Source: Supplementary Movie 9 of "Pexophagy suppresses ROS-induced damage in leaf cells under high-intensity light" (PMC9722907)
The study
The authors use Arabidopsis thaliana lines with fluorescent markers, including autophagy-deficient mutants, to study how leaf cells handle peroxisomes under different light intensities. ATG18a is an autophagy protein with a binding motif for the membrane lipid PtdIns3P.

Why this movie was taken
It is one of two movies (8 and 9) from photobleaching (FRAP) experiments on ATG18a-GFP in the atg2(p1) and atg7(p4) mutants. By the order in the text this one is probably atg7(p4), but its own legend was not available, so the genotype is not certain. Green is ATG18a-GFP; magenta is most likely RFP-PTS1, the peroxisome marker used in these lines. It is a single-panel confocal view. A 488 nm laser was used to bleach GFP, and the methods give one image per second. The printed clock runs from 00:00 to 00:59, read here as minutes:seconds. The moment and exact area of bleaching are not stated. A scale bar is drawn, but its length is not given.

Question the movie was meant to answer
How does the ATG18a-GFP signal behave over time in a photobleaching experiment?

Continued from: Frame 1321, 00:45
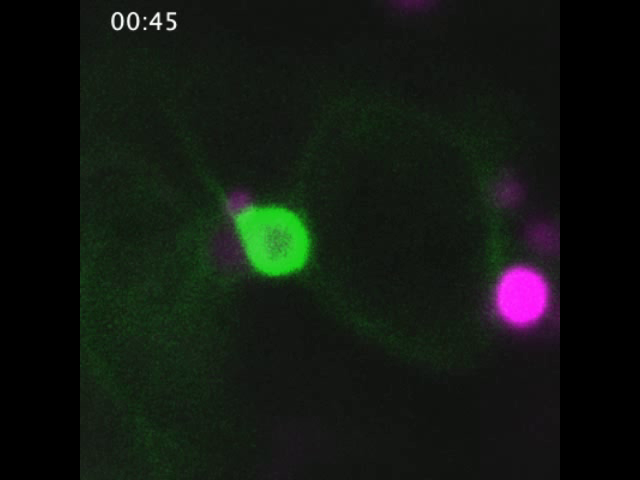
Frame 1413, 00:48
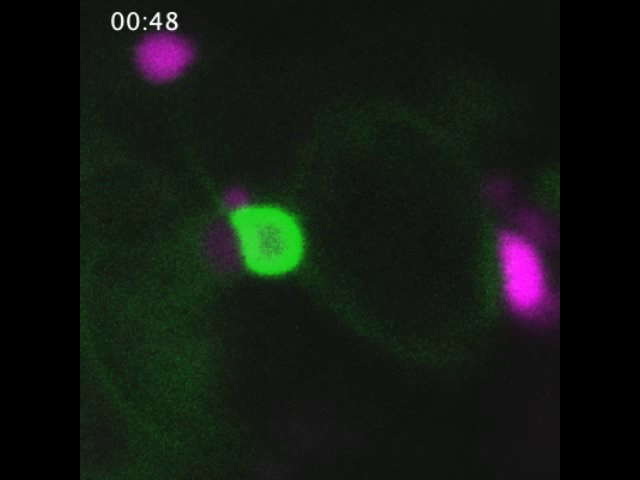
Uncoated peroxisomes change shape as they move, as if being pulled. The large one on the oval's far side pauses until 00:46, narrows slightly by 00:47, then stretches along the rim by 00:48. Its front advances more than twice as far as its rear, toward the dim pair ahead. That fits myosin pulling at the front while the rear lags, or squeezing into thin cytoplasm, since cytosolic ATG18a-GFP now lines its whole inner flank. A fainter RFP-PTS1 patch lies against its outer rear, however, so a second, out-of-focus peroxisome or tilt may exaggerate the stretch. The dim pair barely moves, so the coupling I suggested at 00:45 is not seen here.

Another peroxisome enters elongated and, if it is the same organelle, covers about two and a half of its lengths between 00:46 and 00:47. It then rounds up and nearly stops beyond the strand from the coat's tip, suggesting an intermittent pull.

The coated cluster drifts slightly together, its coat indenting where the uncoated neighbour presses in. GFP overlap on the third peroxisome shrinks, favouring stacking over ATG18a recruitment. The coat itself shows no clear gain or loss.

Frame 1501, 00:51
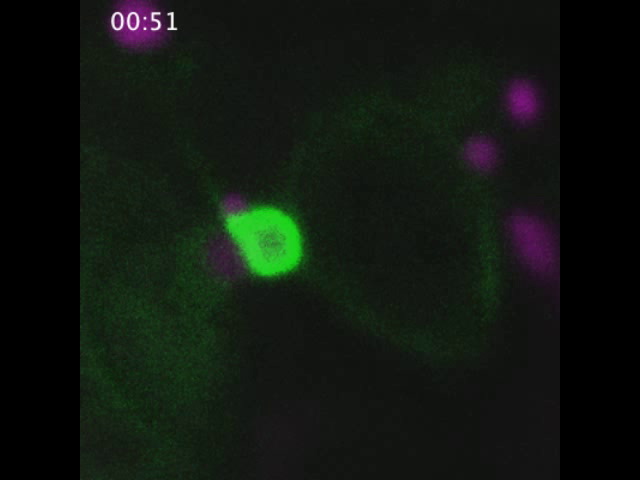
One small uncoated peroxisome now overtakes its partner on the oval's far side, so the dim pair is carried independently rather than as a unit. If identities hold, the rear one draws level by 00:50, then jumps about two of its own lengths ahead by 00:51, while the other moves less than one. That burst suggests a myosin-driven run. The two blur together at 00:49 but separate cleanly, so they overlapped rather than fused.

The large peroxisome behind them rounds up by 00:49 mainly because its rear catches up with a nearly stationary front, which favours a brief forward pull on a deformable organelle, as proposed at 00:48. A fainter RFP-PTS1 patch stays behind where the rear had been, so two overlapping peroxisomes moving apart could also account for part of this. It then dims and edges outward, probably leaving focus. The peroxisome beyond the strand restarts, then nearly stops after 00:50.

The coated tip draws out toward the strand and the indentation beside it straightens as the uncoated neighbour slides down the coat's flank. The tip overlaps the third peroxisome most at 00:50 and less by 00:51, again favouring stacking. ATG18a stays confined to the coated organelle, with no clear gain or loss.

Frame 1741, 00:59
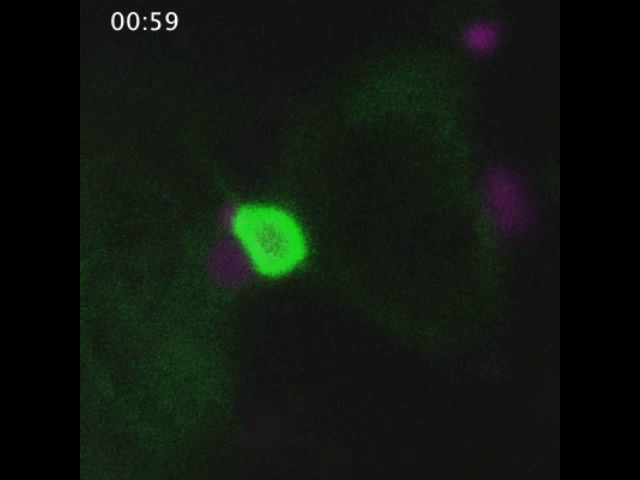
The targeted peroxisome ends the movie still alone in its dense ATG18a-GFP coat, which has held a true plateau since about 00:40, not only at its near-saturated rim but also over its unsaturated centre. Counting from the bleach at 00:05, the centre regained half of its eventual rise in about seven seconds and the rest more slowly. It stays well below its 00:00 level, having regained at most about two-thirds of what was lost. The shortfall need not mean a stably bound fraction, because the cytosolic pool was bleached too. Replenishment by free ATG18a fits this course best. If this is atg7, ATG18a accumulation and turnover do not require ATG8 lipidation.

Both uncoated neighbours remain in contact. One dents the coat's flank around 00:55 to 00:57; by 00:59 the third has slid round the tip, which blunts. Neither gains a visible coat.

Beyond the oval, the leading small peroxisome runs about two lengths by 00:52 and leaves. Its former partner creeps and sharpens until 00:57, then covers about two diameters by 00:59, again probably by intermittent myosin pulling. The large peroxisome eases toward the rim and dims, while cytosolic ATG18a-GFP broadens at one end of the oval and fades at the other, probably because the layer tilts through focus.

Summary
ATG18a, an autophagy protein that binds PtdIns3P, coats one peroxisome in this leaf cell and leaves the peroxisomes touching it uncoated. In normal pexophagy, such marking leads to a phagophore and vacuolar delivery. In atg7, the likely genotype, a stalled, marked peroxisome would be expected. The continuous coat supports atg7: the paper's labelled atg7 movie (7) shows a peroxisome enclosed in the same way, whereas its atg2 movie (6) shows patches that do not surround the peroxisomes.

The coat is near-saturated at 00:00. At 00:05, marked "Photobleach" on the movie, ATG18a-GFP and the presumed RFP-PTS1 dim across the field, leaving a thin continuous ring. The coat brightens from the very next second, on all sides of the organelle, quickly to about 00:12 and then slowly to about 00:40; its rim saturates early, but its centre shows the later rise and the plateau. This fits free cytosolic ATG18a replacing bleached protein, though the source of the returning signal is not shown.

The coated cluster stays together, turning and drifting with the cytoplasm. Uncoated peroxisomes pass in stop-start runs, especially at 00:31–00:43 and 00:46–00:59, probably pulled by myosin on actin. No engulfment or loss of the coated peroxisome is visible.

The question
Largely answered in kind, not in numbers. ATG18a-GFP drops at 00:05 and returns without a front spreading from one side. Over the unsaturated centre, half of the eventual rise is regained in about seven seconds, so at least part of the coat probably exchanges with a free pool within seconds. Cytosolic GFP falls to about a third, levels off near half by about 00:10, and the coat keeps rising after that; GFP dark-state recovery, a known artefact of such experiments (PMC4169462), should have raised both alike, so it is unlikely to be the main cause. Recovery is incomplete: the centre regains at most about two-thirds of what it lost. Because the free pool was bleached too, this is not a mobile fraction. In the paper's other bleaching movie (8, probably atg2), where a small circle was marked for bleaching, ATG18a-GFP there regained half its loss in about two seconds and nearly all within ten, while the second marker did not return. The frames at 00:00, 00:05, 00:08 and 00:40 show the course best. Saturation, focus and an unknown display scale prevent a reliable rate.

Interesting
1. RFP-PTS1 in the coated peroxisome and its uncoated neighbour stays low and keeps fading after 00:05, whereas several peroxisomes arriving later are bright (00:28, 00:43), which argues for real bleaching of the field rather than lowered detection. The matrix is probably closed to exchange on this timescale, unlike the coat. Moderate confidence; focus matters. Test with separate-channel FRAP and z-stacks.

2. ATG18a does not visibly spread despite prolonged contact between peroxisomes, even though the coat itself appears to turn over. Damage or PtdIns3P may be specific to one organelle's membrane. The selectivity is clear here, the cause speculative. Test with PtdIns3P and oxidation sensors, and with PI3-kinase inhibition.

3. The coated cluster stays together while other peroxisomes run, yet it rocks by about 30 degrees and back (00:19–00:21) and turns again at 00:26–00:28. It may be loosely tethered or trapped beside the presumed chloroplast, but the equally slow uncoated neighbours argue against the coat alone. Low confidence in a tether. Test by tracking many coated and uncoated peroxisomes with actin and chloroplast markers, and with optical tweezers.

